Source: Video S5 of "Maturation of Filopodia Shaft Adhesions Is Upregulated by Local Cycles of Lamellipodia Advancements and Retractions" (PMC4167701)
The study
The authors film fibroblasts spreading on fibronectin-coated glass or polyacrylamide gels, and ask how adhesions formed along filopodia (thin protrusions) relate to the movements of the neighbouring lamellipodium (the thin sheet at the cell edge).

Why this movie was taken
It is part of the experiments on substrate stiffness. A REF52 rat embryonic fibroblast, stably expressing β3-integrin-EGFP, is on a soft polyacrylamide gel (7.4 kPa) covalently coated with fibronectin. No drug treatment is stated. Only the red channel is shown: the lipophilic membrane dye DiI, which marks cell membrane; the integrin signal is not shown. Single panel, confocal microscopy at 37°C. The white rectangle marks the cell-edge region that the authors used for a montage. Filming began about 103 min after plating and covers about 10 min, at 20 s per frame; the printed clock runs from 0 to 580 s in the frames supplied. Scale bar 10 µm.

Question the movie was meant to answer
How does the cell edge, including the boxed region, behave over time on a soft substrate?

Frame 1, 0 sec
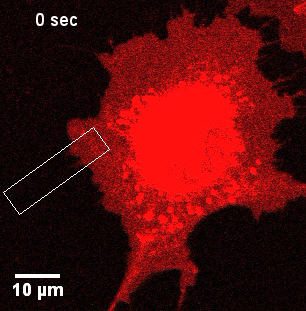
This fibroblast spreads by pushing its membrane outward over fibronectin while holding onto what it has gained. In fibroblasts generally, branched actin polymerises against the edge to drive the flat lamellipodium, bundled actin drives filopodia, and integrins such as β3 link that actin to fibronectin. Myosin pulls back on these links, and on a compliant gel they typically bear less force and mature less readily, so the edge may gain ground and lose it again. The movie tests this at 7.4 kPa; because only DiI is shown, it reports where membrane goes, and adhesions must be inferred.

About 103 min after plating, the cell is already well spread but not round. A thick central body, saturated with DiI and bordered by bright puncta that are probably endocytosed, dye-loaded vesicles, gives way to a thin, dimmer sheet with a scalloped margin. Smooth concave arcs between the tapering extensions at the lower side suggest an edge under tension, held at a few anchored points. Fine processes span the gap toward a neighbouring cell. In the boxed region, a short, lobed protrusion faces bare gel, with no clear filopodium ahead of it. One frame cannot say whether that lobe is advancing or withdrawing.

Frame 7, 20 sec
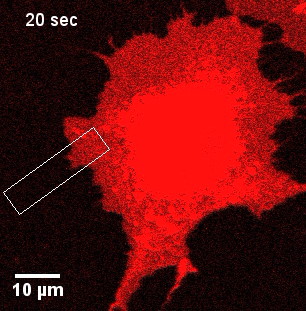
The fibroblast is remodelling its edge locally rather than spreading evenly. The lobe bordering the box changes from rounded to squarer: its outer corner gains just under 1 µm, and inside the box its lower part gains about 2 µm. Those are plausible distances for 20 s of actin-driven protrusion, but one step this small does not establish sustained advance. Most of the remaining margin holds its position, as expected if existing adhesions anchor it, though the integrins are not visible here.

The clearest change is in the slimmer of the two lower extensions, which narrows to a bright, slanted strand while the small point at its base stays put. Probably its thin sheet has collapsed under contractile tension between remaining attachments, gathering membrane into less width. At the upper left, a long slender process stands out from the margin; it was already faintly present at 0 s with the same line and reach, so it is an established process, not a new filopodium. Sheet, neighbouring cell and bare gel all brighten by the same third, so the brightening is an imaging change, not added membrane.

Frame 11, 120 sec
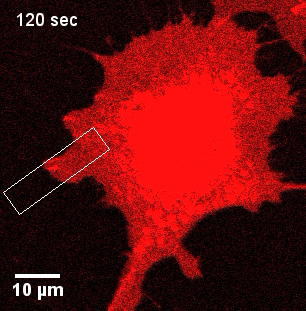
The fibroblast is now clearly protruding into the boxed region. The lower part of the lobe pushes out about 6 µm in 100 s, forming a blunt tongue that advances in uneven steps, which suits actin-driven protrusion alternating with partial grip. At 60 s its lower rim is briefly bright and pointed, and a bright streak later sits at the tip. Either could be a filopodium-like bundle or a fold; DiI cannot distinguish them. The upper corner does not simply hold: it collapses by about 2 µm into a ragged margin at 80 s, then pushes back to near its old position by 120 s while sheet between it and the tongue withdraws 3-4 µm. Lasting adhesion there is therefore doubtful.

Other sites trade area too. The slim lower strand goes by 40 s, probably after its distal attachment released; a short new extension grows from its base point, and a faint thread, perhaps the freed strand, swings from the flank of the long extension, which widens about 3 µm by 80 s. The broad right-hand extension draws in to a thin tether, as a tensioned sheet would. At the upper left, the slender process keeps its reach, as if its far end were anchored, and the sheet advances 1-2 µm along its base.

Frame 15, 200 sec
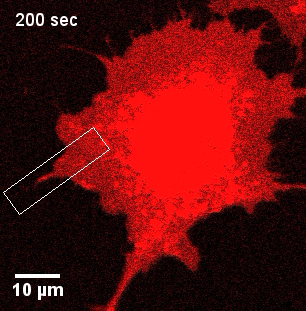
The fibroblast's boxed tongue now loses thin sheet but sends out a narrow process ahead of it. After edging on until 140 s, the sheet withdraws 2-3 µm by 160 s, exposing a filopodium-like process. The earlier bright streak was therefore more likely a bundle than a fold. The process is not just left behind: it lengthens, reaching nearly 4 µm beyond the tongue's 120 s reach by 180 s, over gel the sheet had not covered, then shortens to a bright part about 4 µm long by 200 s with a faint trace ahead. Such growth points to a true filopodium rather than a retraction fibre. It may grip fibronectin through β3 or other integrins, although its sideways swing suggests that any hold is incomplete.

Next to it, the upper corner pushes out and falls back by 160 s; sheet then fills in beneath it, turning a point into a rounded lobe by 200 s, and the notch below the tongue also fills. A process ahead of the edge may give new lamellipodium something to advance along, but this is inference.

The long lower extension thins from about 6 to 2 µm, mostly by one side drawing in, probably under contractile tension. The short extension beside it broadens at its base.

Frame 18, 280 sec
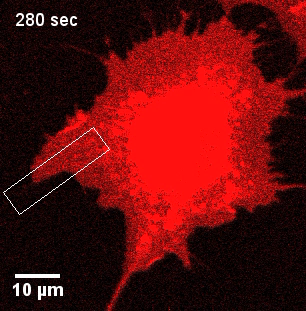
The fibroblast's boxed tongue now switches from retraction to protrusion, and its sheet advances about 5 µm along the line of the filopodium-like process. The advance at the tip is quickest in the last 20 s, probably because actin assembly outpaces rearward flow. The process dims but stays faintly traceable ahead of the sheet at 240 and 260 s, its end holding near one spot; by 280 s the lower corner has passed the end of its earlier bright part by about 1 µm and lies 1-2 µm short of that spot. This is as expected if the filopodium held the gel and the sheet built along it, though DiI cannot show whether an adhesion was there.

The neighbouring upper lobe first merges with the tongue, then draws back a few micrometres. Its margin is bright and ragged by 280 s, probably from membrane folding or ruffling where grip was weak.

Along the top, the sheet withdraws and leaves slender processes standing out, repeating the boxed region's earlier retraction. The short lower extension collapses to a point, while new lamellipodium fills part of the concave margin beside it.

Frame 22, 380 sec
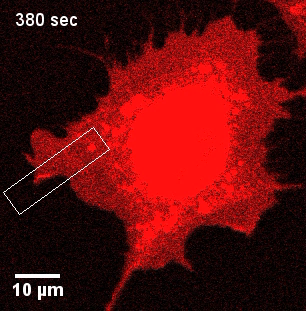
The fibroblast's boxed tongue reaches its greatest extent and then stalls, and protrusion moves to its flanks. Its upper corner gains about 3 µm more by 320 s, widening the tip, then the sheet withdraws between the two corners by 380 s, leaving each as a pointed process. The lower tip stays within 1-1.5 µm of its 280 s position throughout, which strengthens the case for an adhesion there, although the bright strand behind it could be an actin bundle or a folded edge.

On the upper flank, a new rounded lobe grows about 4 µm, mostly after 320 s, while the ragged margin closer to the body flattens and draws back. Below the tongue, lamellipodium smooths a jagged edge into a convex front. Probably actin assembly shifts to wherever rearward pull is locally weaker.

Elsewhere, sheet fills the arc beside the persistent short lower point. The lower-right edge advances, then becomes concave behind a pointed corner, suggesting contraction against an anchor. The upper-left margin withdraws around slender processes again.

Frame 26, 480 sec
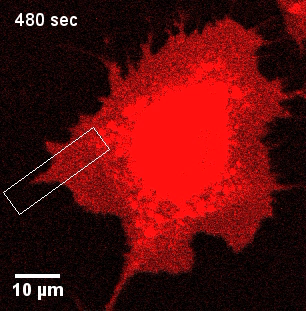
The fibroblast's boxed tongue now loses most of its sheet, but not at its lower tip. The upper lobe sharpens into a point by 420 s, then that point draws back 3-4 µm between 440 and 480 s, while the margin between the two corners withdraws about 4 µm overall. The lower tip turns blunt and slips back about 1 µm by 440 s, yet by 480 s a slender process reaches its 380 s position again, with a faint trace 1-2 µm further, about where the process seen at 240-280 s ended. No such trace shows ahead of the sheet from 320 to 440 s, so the process either re-extended to the same place or came back into focus; a lasting foothold there is possible but not shown. Probably contraction outpaces protrusion here, and the upper point lost its grip.

Elsewhere, sheet fills in behind the short lower point and stops near its tip, as if that anchored process set its reach. The lower-right lamellipodium advances 4-5 µm. Below the tongue, the front gains 1-2 µm; its bright rim at 420 s is gone by 440 s, more like a ruffle or fold than a stable bundle.

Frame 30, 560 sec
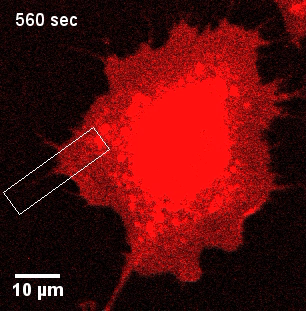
The fibroblast now trades ground between sites, losing sheet in the boxed tongue while lamellipodium refills its upper-left margin. The tongue's front slips back 1-2 µm in its middle and up to 5 µm at its lower corner, leaving a slender process at each corner. The upper one ends about 2 µm beyond the former point. The lower one thins and dims but stays faintly traceable for several micrometres ahead of the sheet, so the process outlasts the sheet there; whether it still grips cannot be told. The margin below the tongue also draws back 2-3 µm and leaves a third slender process, probably a retraction fibre.

Along the upper left, mostly after 520 s, sheet fills the gaps between slender processes and stops near several of their tips. This fits filopodial adhesions giving lamellipodium a foothold, though integrins are not visible.

The lower-right lamellipodium brightens at its rim by 500 s and loses about 3 µm by 520 s, and the bright band then shifts back along its outer flank. That suggests poorly attached membrane folding into a ruffle. The lobe regrows by 560 s, almost to its former reach but without that flank, so actin protrusion probably restarts beside the fold. Next to it, the broad lower extension gains a blunt 2-3 µm corner.

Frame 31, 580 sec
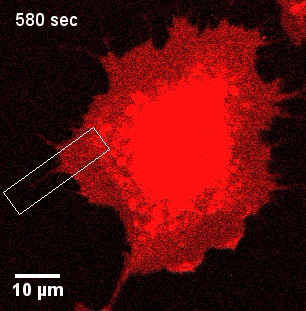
The fibroblast pulls back the blunt corner it had just gained on the broad lower extension. That corner loses about 2 µm in 20 s while a bright, doubled band of DiI forms along its rim. The lower-right lobe brightens at its tip too, although it withdraws little, and the older band on its flank disappears. Brightening alongside withdrawal suggests that poorly gripped lamellipodium is lifting and folding into ruffles, since fibronectin contacts that cannot resist rearward flow would let fresh sheet buckle.

The upper-left lamellipodium instead adds about 1 µm between its slender processes. The boxed tongue's sheet slips back by up to 1 µm, leaving both corner processes out; the lower one again shows as a faint, continuous line ahead of the sheet.

Over these 10 minutes, the edge gains and loses ground locally rather than spreading: the fibroblast's visible footprint stays within about 3%. Sheet often advances near slender processes, but not all of these gains last; whether adhesions explain the difference needs the integrin signal.

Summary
The fibroblast sets actin-driven protrusion against rearward flow and contraction, with integrin adhesions as the likely clutch; only membrane is visible here. On this 7.4 kPa gel it trades ground locally without net spreading: its visible footprint stays within about 3% over 10 minutes. The boxed lobe becomes a tongue that advances about 6 µm by 120 s. Its sheet retreats by 160 s while a filopodium-like process extends, then advances again by 280 s along that process. The tongue peaks at about 300-320 s and stalls. By 580 s most of its later gain is lost, leaving slender processes ahead of a sheet still a few micrometres beyond its start.

Elsewhere, the upper-left margin withdraws between slender processes, then refills mostly after 520 s. One long process there keeps its reach from the first frame to the last while the sheet at its base comes and goes, so it is probably anchored. Lamellipodium also fills concave arcs along the lower margin between 280 and 480 s, so loss at one site accompanies gain at another. Late bright rims on withdrawing sheet suggest ruffling where grip is poor.

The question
The movie answers the descriptive question clearly: the edge fluctuates, and the boxed region protrudes, retracts, re-advances and finally loses most of its later gain (0, 120, 160, 280, 480 and 580 s). It only partly shows how slender processes relate to lamellipodium. In the box, a faint process stays ahead of the sheet until the sheet nearly reaches its end at 280 s, and the lower corner then stalls there, but the advance does not last; at the upper left, sheet refills between processes at 520–580 s. Frames are 20 s apart with four 40 s gaps, so cycles of about 40 s or less would be missed. Adhesions cannot be judged without the β3-integrin channel. In the study's glass movie (Video S3) the boxed edge, after an early advance, wavers within about 2.5 µm around a lasting β3 adhesion, against a swing of about 10 µm here; but these are single cells at different times after plating, so nothing here can be attributed to softness alone.

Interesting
1. The neighbouring cell's sheet presses up to this fibroblast until about 40–60 s, then withdraws: the bare gap roughly doubles, mostly before 280 s, and the last broad contact is gone by 480 s, though fine threads remain. Contact inhibition of locomotion, which in fibroblasts can include contraction of the leading edge (PMC4761371), or broken tethers could explain it. The separation is clear, the cause uncertain. Wider-field imaging with traction maps, before and after cutting the bridges by laser, would test it.

2. The slender processes may be of two kinds. The one at 160–200 s grows over gel the sheet had not covered, so it is probably a true filopodium. Those at 480–580 s mostly lie over ground the sheet covered earlier (lower one at 280 s, upper one at 380–400 s), so some may be retraction fibres. I am moderately confident. Faster imaging of fascin or myosin-10 with β3-integrin could separate tip growth from sheet withdrawal.

3. Lower-margin lamellipodium expands while the tongue shrinks, and total area barely changes, perhaps because membrane tension or a limited actin supply couples distant edges. This is speculative, since coincidence would look the same. Correlating edge velocities across many cells, then halting one protrusion with local photoactivatable Rac inhibition, would test it.

